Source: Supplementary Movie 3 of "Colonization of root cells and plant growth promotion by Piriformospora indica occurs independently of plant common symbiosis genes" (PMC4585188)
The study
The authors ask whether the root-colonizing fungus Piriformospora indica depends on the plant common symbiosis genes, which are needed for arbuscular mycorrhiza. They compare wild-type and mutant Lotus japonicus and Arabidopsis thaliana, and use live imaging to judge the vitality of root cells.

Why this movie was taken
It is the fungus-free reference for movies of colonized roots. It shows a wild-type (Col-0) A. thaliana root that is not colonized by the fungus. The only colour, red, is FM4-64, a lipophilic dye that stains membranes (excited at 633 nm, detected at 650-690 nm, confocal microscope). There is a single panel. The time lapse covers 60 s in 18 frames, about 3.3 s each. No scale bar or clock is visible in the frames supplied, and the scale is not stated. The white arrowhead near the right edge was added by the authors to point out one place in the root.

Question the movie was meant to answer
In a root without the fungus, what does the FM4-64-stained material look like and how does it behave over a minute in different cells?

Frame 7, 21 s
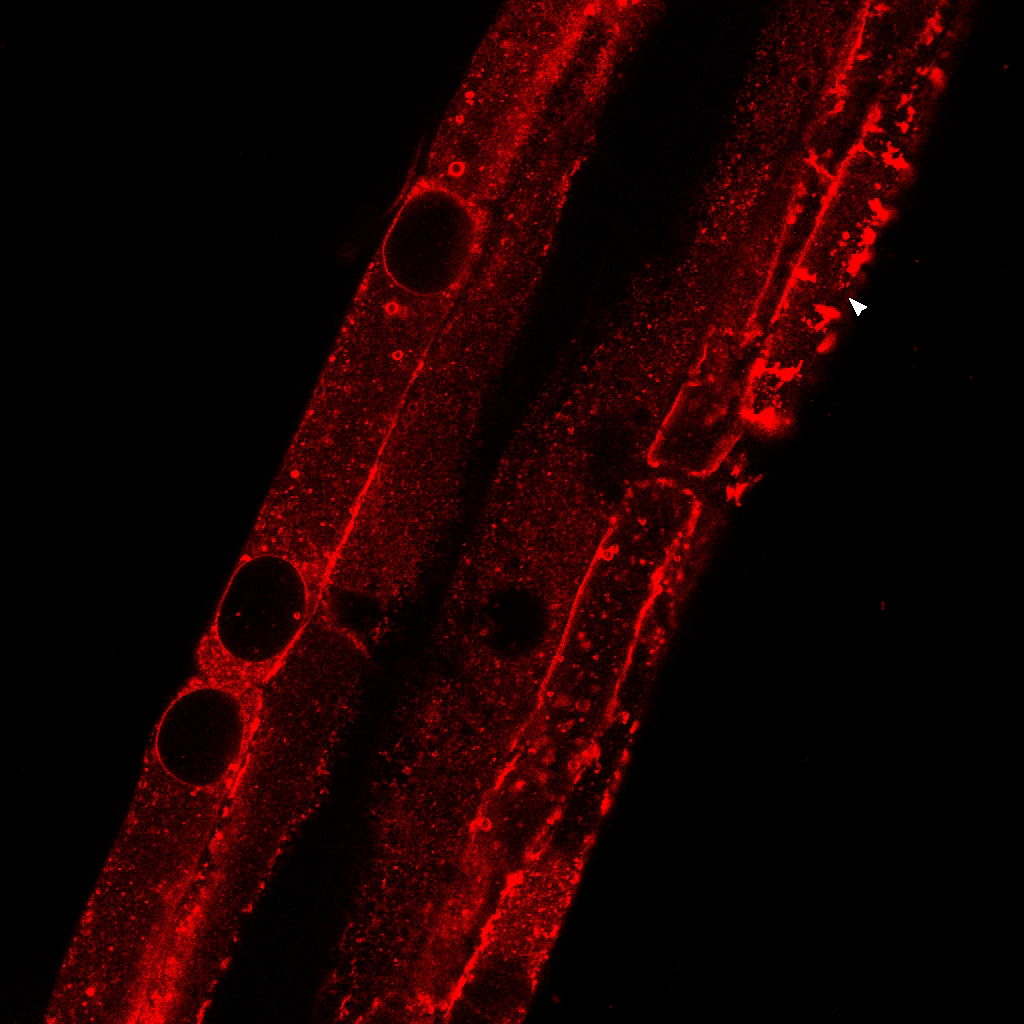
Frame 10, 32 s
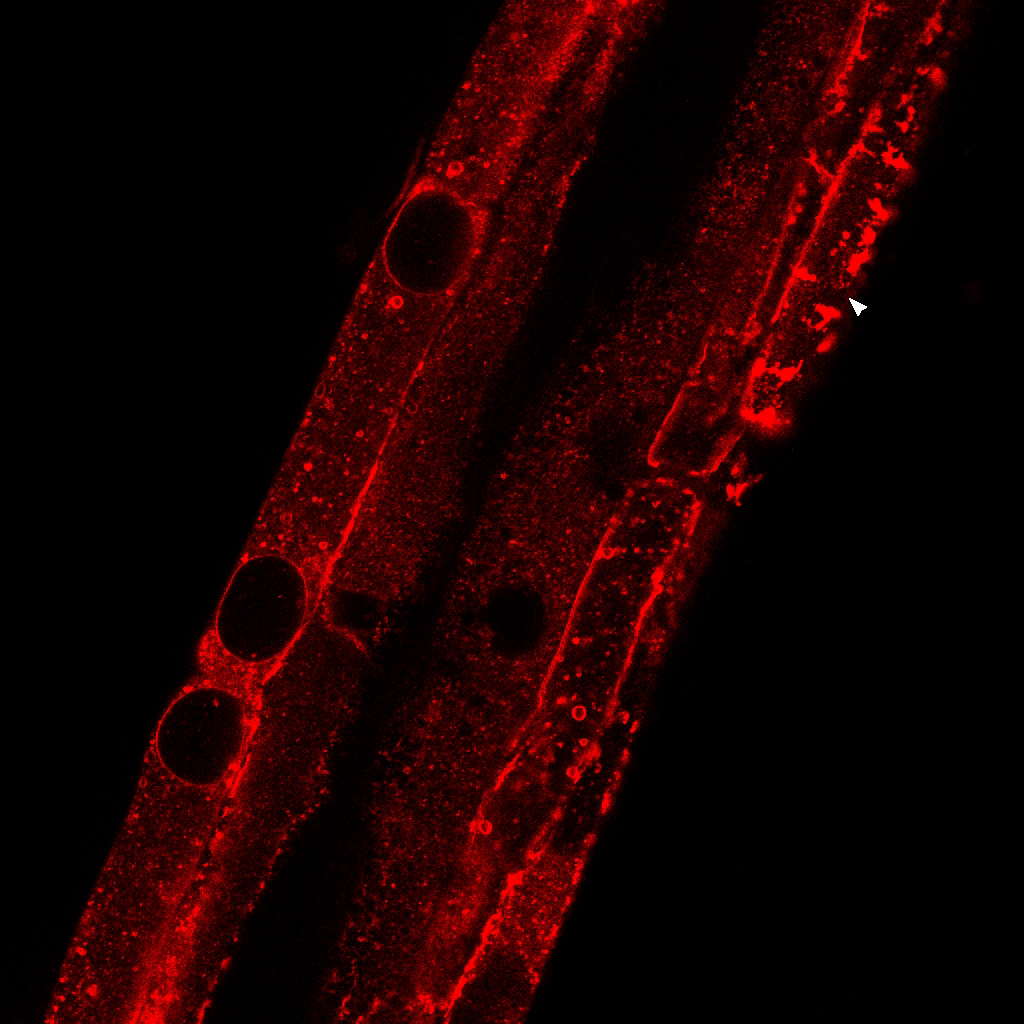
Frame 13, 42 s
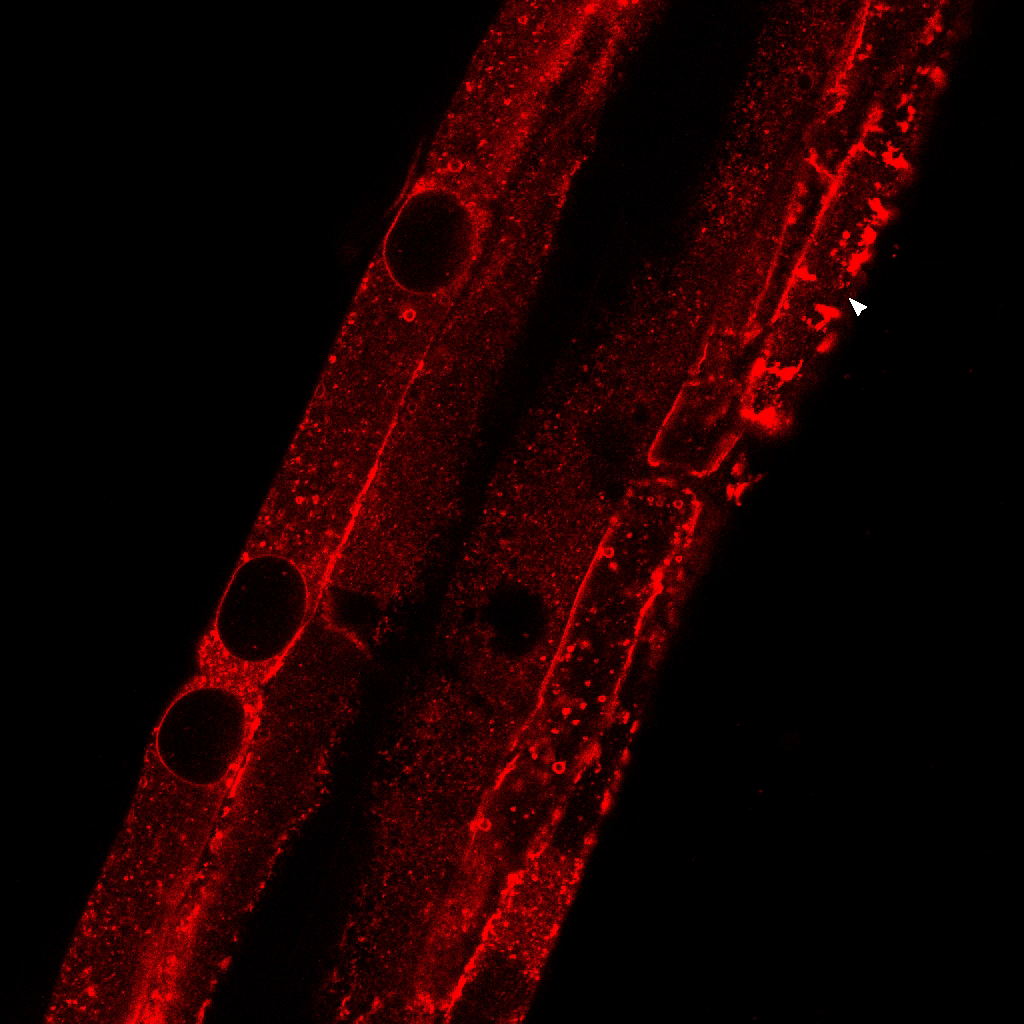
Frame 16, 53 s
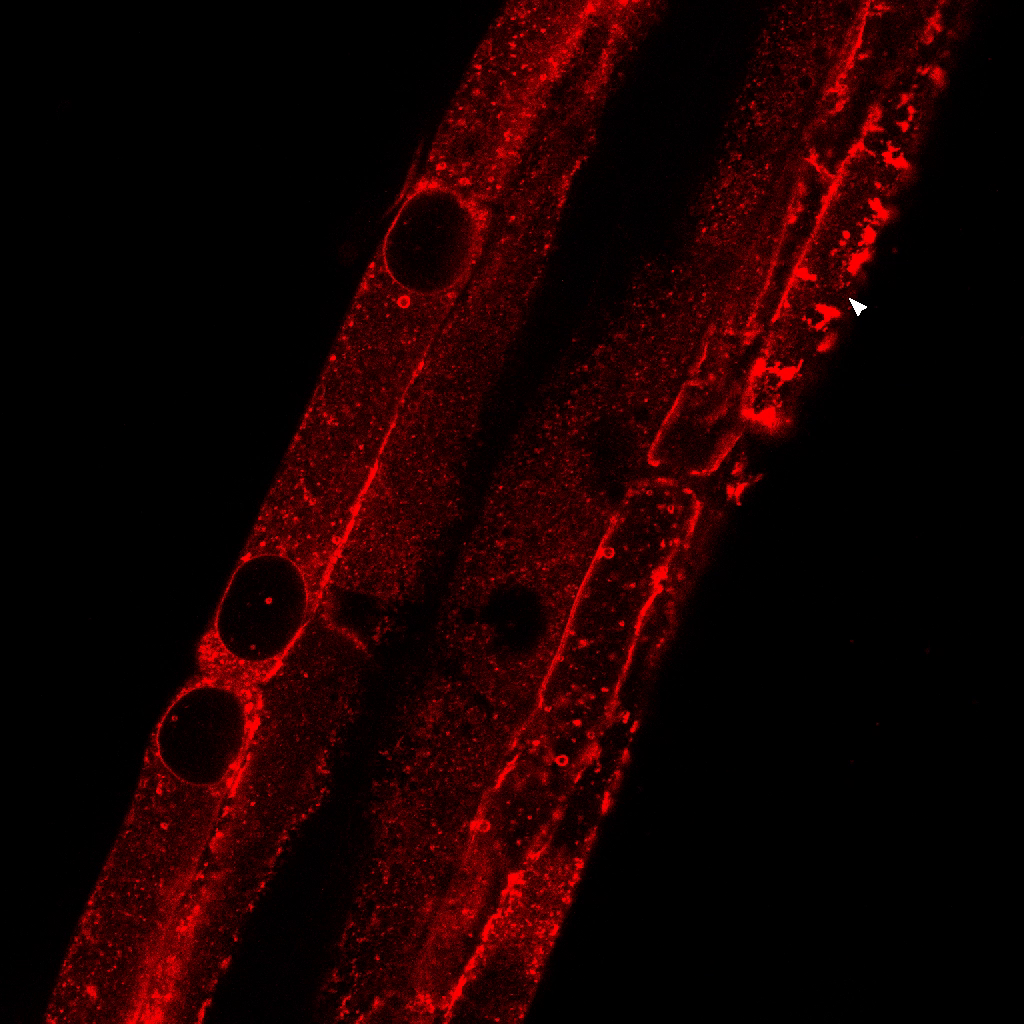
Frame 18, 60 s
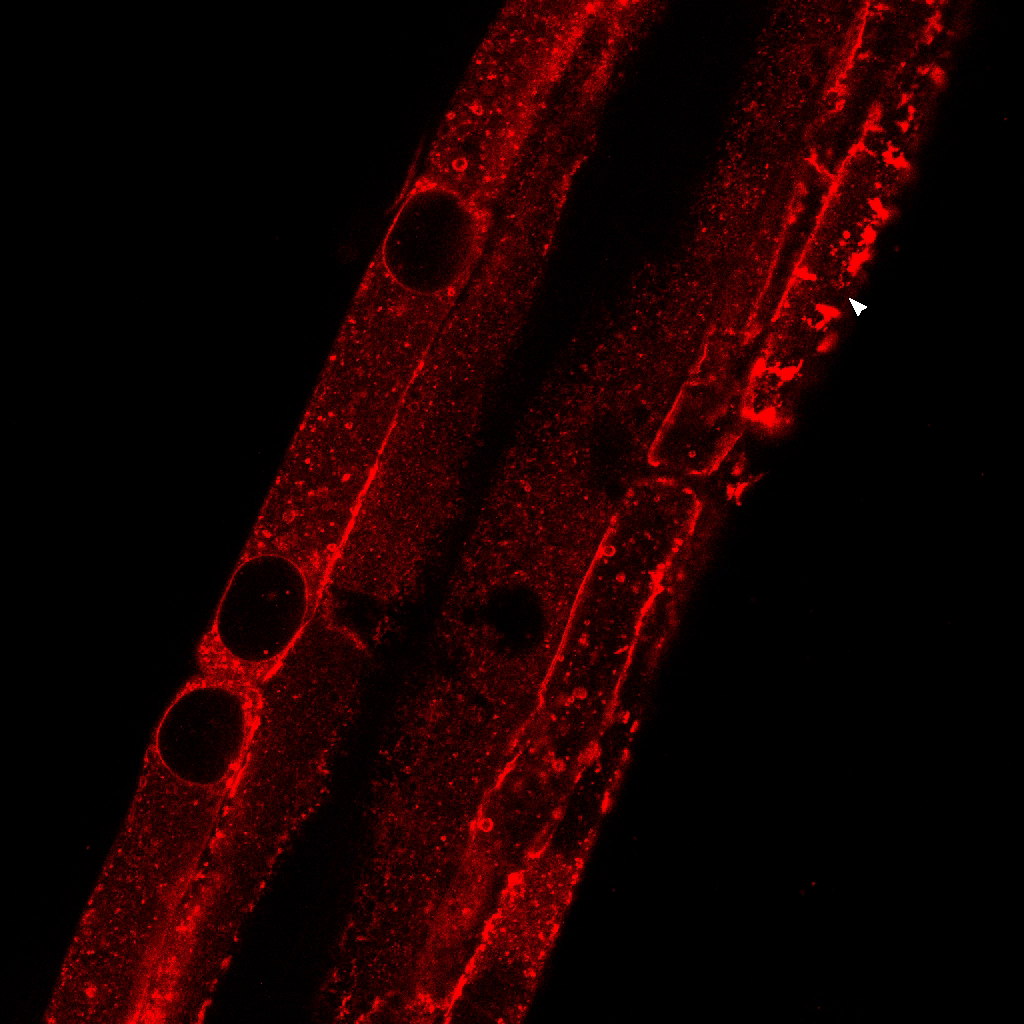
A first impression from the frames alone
An FM4-64-positive body travels inside a rimmed, dye-excluding oval. Seen: a small body appears near the inner side of the oval at 46 s, looks ring-like at 49 s, is a bright spot nearer the centre at 53 s and a dim blur at 56 s, while the rim keeps its shape. Other specks shift in this oval (14-21 s) and in the lowest one. Established: FM4-64 reaches the tonoplast, and vesicles derived from it can enter the vacuole by microautophagy. Inference: if the oval is a vacuole, this is an intravacuolar membrane body in sap; if it is a root-hair base, it is streaming cargo. The steps over 46-53 s run in one direction, which suggests flow but is too short a track to exclude diffusion or several bodies crossing the plane.

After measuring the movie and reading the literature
Membrane specks shift inside clear root cell compartments
In one fungus-free root, three of three clear, membrane-rimmed compartments contain small dye-stained specks that come and go and show no consistent direction, most likely vesicles jostling in the watery vacuole, although the specks lie nearer the rim than free drifting alone would predict.

What could not be tested comes first: this movie has no tonoplast marker, no depth series and no scale, so it cannot prove that the specks sit in a vacuole or that they diffuse.

The observation itself holds. In frames 14 to 18 a body appears near the inner side of the middle oval, is a hollow ring in frame 15, bright in frame 16 and a dim blur in frames 17 and 18. Rim and field are stable. It belongs to a population: specks occur in three of three rimmed ovals, in 17, 16 and 14 of 18 frames, at 2.5 to 5.6 per 10,000 pixels per frame against 0.44 in dim tissue and about 0.13 in bath. One hair-like profile in Movie 1 is similar; two others with stained outlines are essentially empty. Movies 2 and 4 show no comparable oval, and no second fungus-free root exists in the set.

The reader's directed run does not hold. The track stops and reverses, as does a second body. Across all linked triples turns are not forward-biased (8 of 24 positive), but shuffled frames look alike, so diffusion is not demonstrated. Linking is modestly better than chance in two ovals and not in the third; some tracks may join different bodies.

Two results count against freely drifting bodies. Specks lie nearer the rim than uniform scatter in all three ovals, significantly in two, which would fit attached bulbs or streaming along the rim, unless haze there adds false detections. Squared displacement in hand-linked tracks grows somewhat faster than diffusion predicts.

I keep loose vesicles in vacuolar sap as the best reading, at 55%, because of the clear lumen, ring shape, central specks and reversals. Attached bulbs (20%) and streaming (18%) remain open. Root-hair identity is a guess; microautophagy is untested, and short vacuum staining leaves the dye's route uncertain.

The source paper mentions only general movement; its passages, movie legends, Figures 1 and 2, and Supplementary Figures 3 and 4 do not show these specks. The nearest paper already reports FM4-64 vesicles in Brownian motion in plant vacuoles, with smaller aggregates without inhibitor (PMC6901504). What remains new is one further example, three ovals of one root with no stated inhibitor, so interest is low.

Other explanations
1) Bulbs or transvacuolar strands attached to the tonoplast (20%): for - bulbs of 1-10 um are known, and specks are biased toward the rim; against - 32-41% of specks are more than 10 px inside the measured edge, and no in-plane stalk is seen; an out-of-plane stalk is not excluded.
2) Cytoplasmic streaming in a hair base or along the rim (18%): for - short runs in one direction, MSD faster than linear, rim bias; against - reversals, non-positive mean turn cosine over all linked triples, no cytoplasmic haze around central specks. At 3.5 s per frame fast streaming could look random.
3) Cytoplasm above or below showing through (4%): against - a sharp ring, and dim tissue gives only 0.44 detections against 2.5-5.6; no z-stack to exclude it.
4) Bath particles, noise, rim haze or compression as the whole effect (3%): bath density 0.13; rim haze may contribute some detections.
5) Several bodies crossing the plane instead of one: a live possibility for the track, given weak linking and jumping signal. It changes the track, not the presence of specks.
6) Staining or vacuum damage letting dye reach internal membranes (4 min, 260 mm Hg): not excluded; affects labelling route.

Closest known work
PMC6901504 (passages opened), Sucrose Starvation Induces Microautophagy in Plant Root Cells, 2019 - nearest. Same: FM4-64 vesicles inside plant vacuoles with Brownian motion, released from the tonoplast; smaller vesicle aggregates also in wild-type Arabidopsis roots without inhibitor. Differs: starvation, mostly E-64d, up to 24 h staining, root tip or transition zone and BY-2 cells. Left as new: only an example without a stated inhibitor, after short staining, in three ovals of one root.
PMC13197226 (passages opened), 2026. Same: more GFP-ATG8 puncta inside vacuoles of hair-forming than non-hair root cells. Differs: ATG8 marker, no FM4-64 motion.
PMC4411111 (passages opened), RBB1 bulbs, 2015. Same: mobile spheres in the vacuole lumen. Differs: attached to tonoplast or strands, tonoplast-protein labelled, few in the parental root line.

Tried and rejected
Drift and smooth dimming as causes: rejected. Bath particles or noise: rejected by density controls. First absolute-threshold detector counted noise at low thresholds and was replaced by median subtraction. Directed flow: not supported by all linked triples, but they do not differ from shuffled frames. Uniform free scatter: contradicted in direction in 3 of 3 ovals, significantly in 2. Water-diffusion size estimate: uninformative without scale. Linking in the top oval: no excess. The linker has no clean positive control: the attempted one, a bright cytoplasmic ring vesicle, gave only a jittery brightest-point position, and a planned synthetic-spot test was not completed; so failure to link is weak evidence. Searches on root-hair vacuole motion gave no closer paper.

